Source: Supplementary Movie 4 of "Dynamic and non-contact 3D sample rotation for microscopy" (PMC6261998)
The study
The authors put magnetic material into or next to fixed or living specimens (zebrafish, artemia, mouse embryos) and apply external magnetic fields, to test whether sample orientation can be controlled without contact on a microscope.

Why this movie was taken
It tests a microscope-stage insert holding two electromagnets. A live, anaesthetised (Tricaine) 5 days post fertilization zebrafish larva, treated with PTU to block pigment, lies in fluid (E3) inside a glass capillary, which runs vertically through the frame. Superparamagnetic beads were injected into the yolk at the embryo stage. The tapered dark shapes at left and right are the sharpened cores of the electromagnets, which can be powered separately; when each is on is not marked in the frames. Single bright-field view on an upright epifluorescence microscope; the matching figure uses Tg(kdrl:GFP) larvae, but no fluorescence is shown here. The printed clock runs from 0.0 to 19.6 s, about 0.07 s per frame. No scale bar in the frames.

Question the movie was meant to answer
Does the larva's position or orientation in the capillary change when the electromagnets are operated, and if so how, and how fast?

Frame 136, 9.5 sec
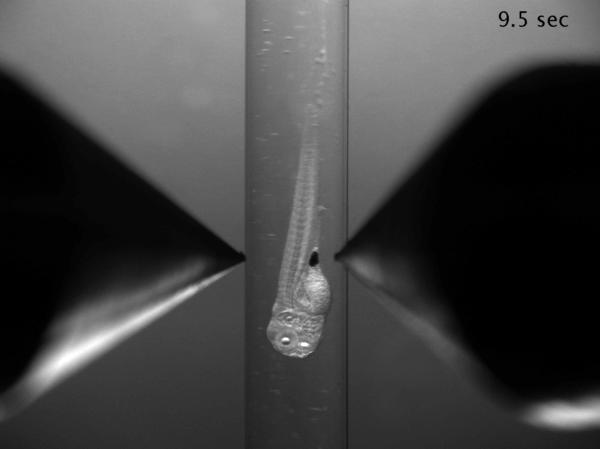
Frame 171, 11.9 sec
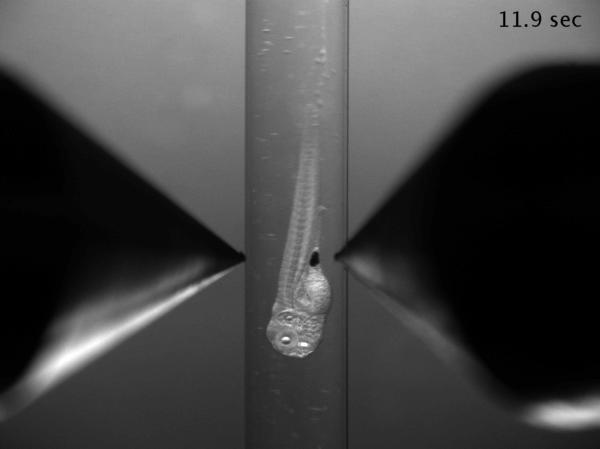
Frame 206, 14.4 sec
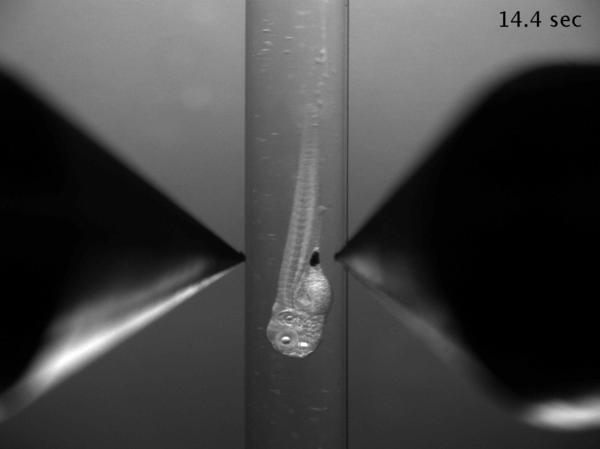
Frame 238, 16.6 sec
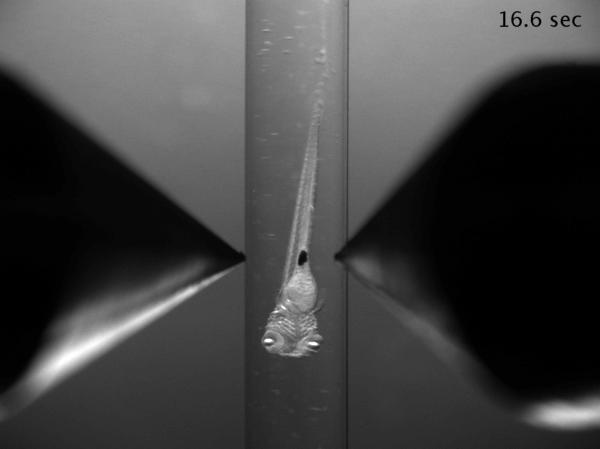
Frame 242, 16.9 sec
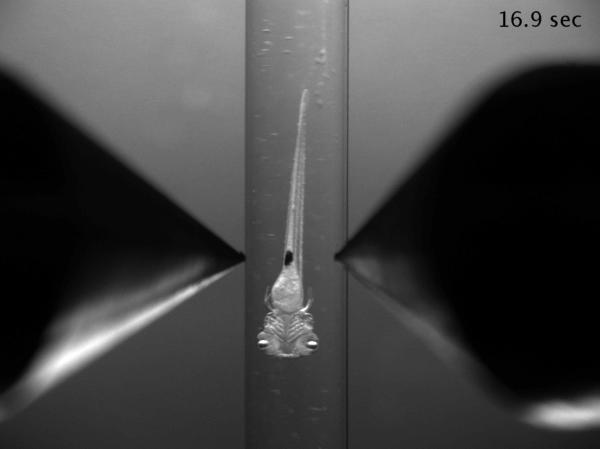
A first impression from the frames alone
Two near-mirror side-lying rests at the same place in the tube suggest a bistable body that the magnets flip. In frames 1-25 and 121-206 the head occupies nearly the same part of the capillary width, although the belly faces opposite cores and the tail lean is mirrored. After each tow to a wall (about 4.6 s and 17.4 s) the body moves back toward the middle while the belly keeps its new side. Inference: both poses may be gravity-and-glass minima at the lowest line of a round tube, with magnet pulses pushing the larva over a belly-up barrier between them. If so, orientation would latch without current, which matters for heating during long imaging, but intermediate angles would need continuous power. The notes treat the rests as possibly unpowered without drawing out this bistability.

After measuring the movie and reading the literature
Magnet-flipped fish larva rests on either side
In one sedated fish larva with magnetic beads in its yolk, each of two rolls over belly-up ended with the animal sliding back from the tube wall and staying on its new side, which the paper already describes as settling in a resting position once the magnet is off.

What is missing comes first. The coil currents are not shown, the larva is never released short of belly-up, and there is no bead-free control. So a two-state body with a belly-up barrier cannot be tested here. There is one larva and two flips, one each way.

A sedated larva lies in a glass tube between two magnet tips with a bead clump in its yolk. The first reader saw two near-mirror side-lying rests at the same place. That holds. The head centre is at 304.9 and 300.0 px in a tube about 100 px wide. The bead clump changes sides, the trunk lean reverses from about +7 to -7 degrees, and the first pose matches the mirrored second one (0.83) far better than the un-mirrored one (0.27). The mirroring is imperfect: the second rest is less far onto its side.

In 2 of 2 slide-backs from a wall the belly kept its new side. The second slide-back began only about 25 degrees past belly-up and still ended near 69 degrees. It was unfinished when the movie ended, and its projected end depends on the fit. Some measurements go against a simple fall to the side. Before the first slide-back the roll went from about 59 to 46 degrees, toward belly-up, before turning to the side. The second rest begins to drift left at frame 208, nearly stalls with roll again moving toward belly-up, then crosses. That drift could be a weak left pull or the right magnet being switched off, the very case that would refute the reading. The bead sits at the same projected place in the second rest as when held at the wall, so its position cannot decide it.

The paper's text favours unpowered rests: after switch-off the larva is released and settles in its resting position, and the flip runs from a left lateral to a right lateral resting position. An embryo kymograph marks on and off and shows a pose stable for over a minute afterwards. But Figure 2 marks the centred poses 'M1 on' and 'M2 on', a mismatch that leaves some doubt.

Elsewhere, sedated larvae settle into a few poses set by the floor, dorsal-down being common in round wells, which weakens any general claim that belly-up is unstable. Larvae are argued to be unstable in roll without active control. None of the three other movies opened contains a comparable larva.

The settling is real and already reported. What remains is a measured roll during slide-back and an untested suggestion that the tube and body form a latch.

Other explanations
1. Right magnet still on, perhaps weaker, through rest B, switched off at about 14.5 s (the refuting case the first reader named). For: 'M2 on'-type labels; rest-B bead x equals the wall-held x (313.5, 313.4); motion at frame 208 is a leftward ease into a near-stall with roll going toward belly-up, as a release might look. Against: head left the right wall by 18 px at 6.8-7.5 s; text says settling follows switch-off. Even so, the belly stayed right through the near-stall, only about 1 s. About 20%. 2. Opposite magnet pulled it off the wall. For: abrupt return. Against: belly then rolls further away from that magnet and bead creeps toward the near one (307.8 to 313.5). About 7%. 3. A broad band of friction-held rests, not two wells. For: unequal A and B; rest A drifts 283.0 to 283.7 px; unfinished second return. Against: 2 of 2 slide-backs end in large roll toward the side. About 20%. 4. Swimming: about 2% (sedated, smooth). 5. Stage drift or splice: under 2%.

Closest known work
Nearest: PMC6261998 (source, opened): same movie, reports settling after switch-off in left and right lateral resting positions and embryo poses stable unpowered. Left as new: only the measured roll during slide-back and the untested idea of a belly-up barrier. PMC5061318 (opened): sedated larvae settle dorsal-down or lateral-down by floor shape (42.5% dorsal-down flat, 68.8% round); same idea of a few passive poses; wells, no magnet; speaks against belly-up always being unstable. PMC10006170 (opened): argues larvae are unstable in roll and hold upright by active bends; no tube or magnet. PMC10944478 (opened): stepwise stable acoustic trapping orientations, but the field stays on. PMC7892888 (opened): larvae return to an equilibrium position after acoustic rotation. PMC5099576 (opened): axial rotation by magnetic artificial cilia, no passive bistable rest in the passages read. PMC13626079 (abstract only): bistable superparamagnetic dimers; magnetic, not gravitational.

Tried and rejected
First bead tracker failed and was replaced. Lens pairing fails in frames 1-25 (far lens hidden); those values unused. Exact return to A: fit end point 282.5-290 px, not claimed. First stillness comparison lacked a like-for-like control; redone. Bead edge sharpness as a height (hence power) proxy: A 0.33, held 0.37, B 0.24; changes with roll too, so uninformative. Figure files are not in the sandbox, so Fig. 2 could not be registered to frames. Bead x alone cannot show that B is unpowered.

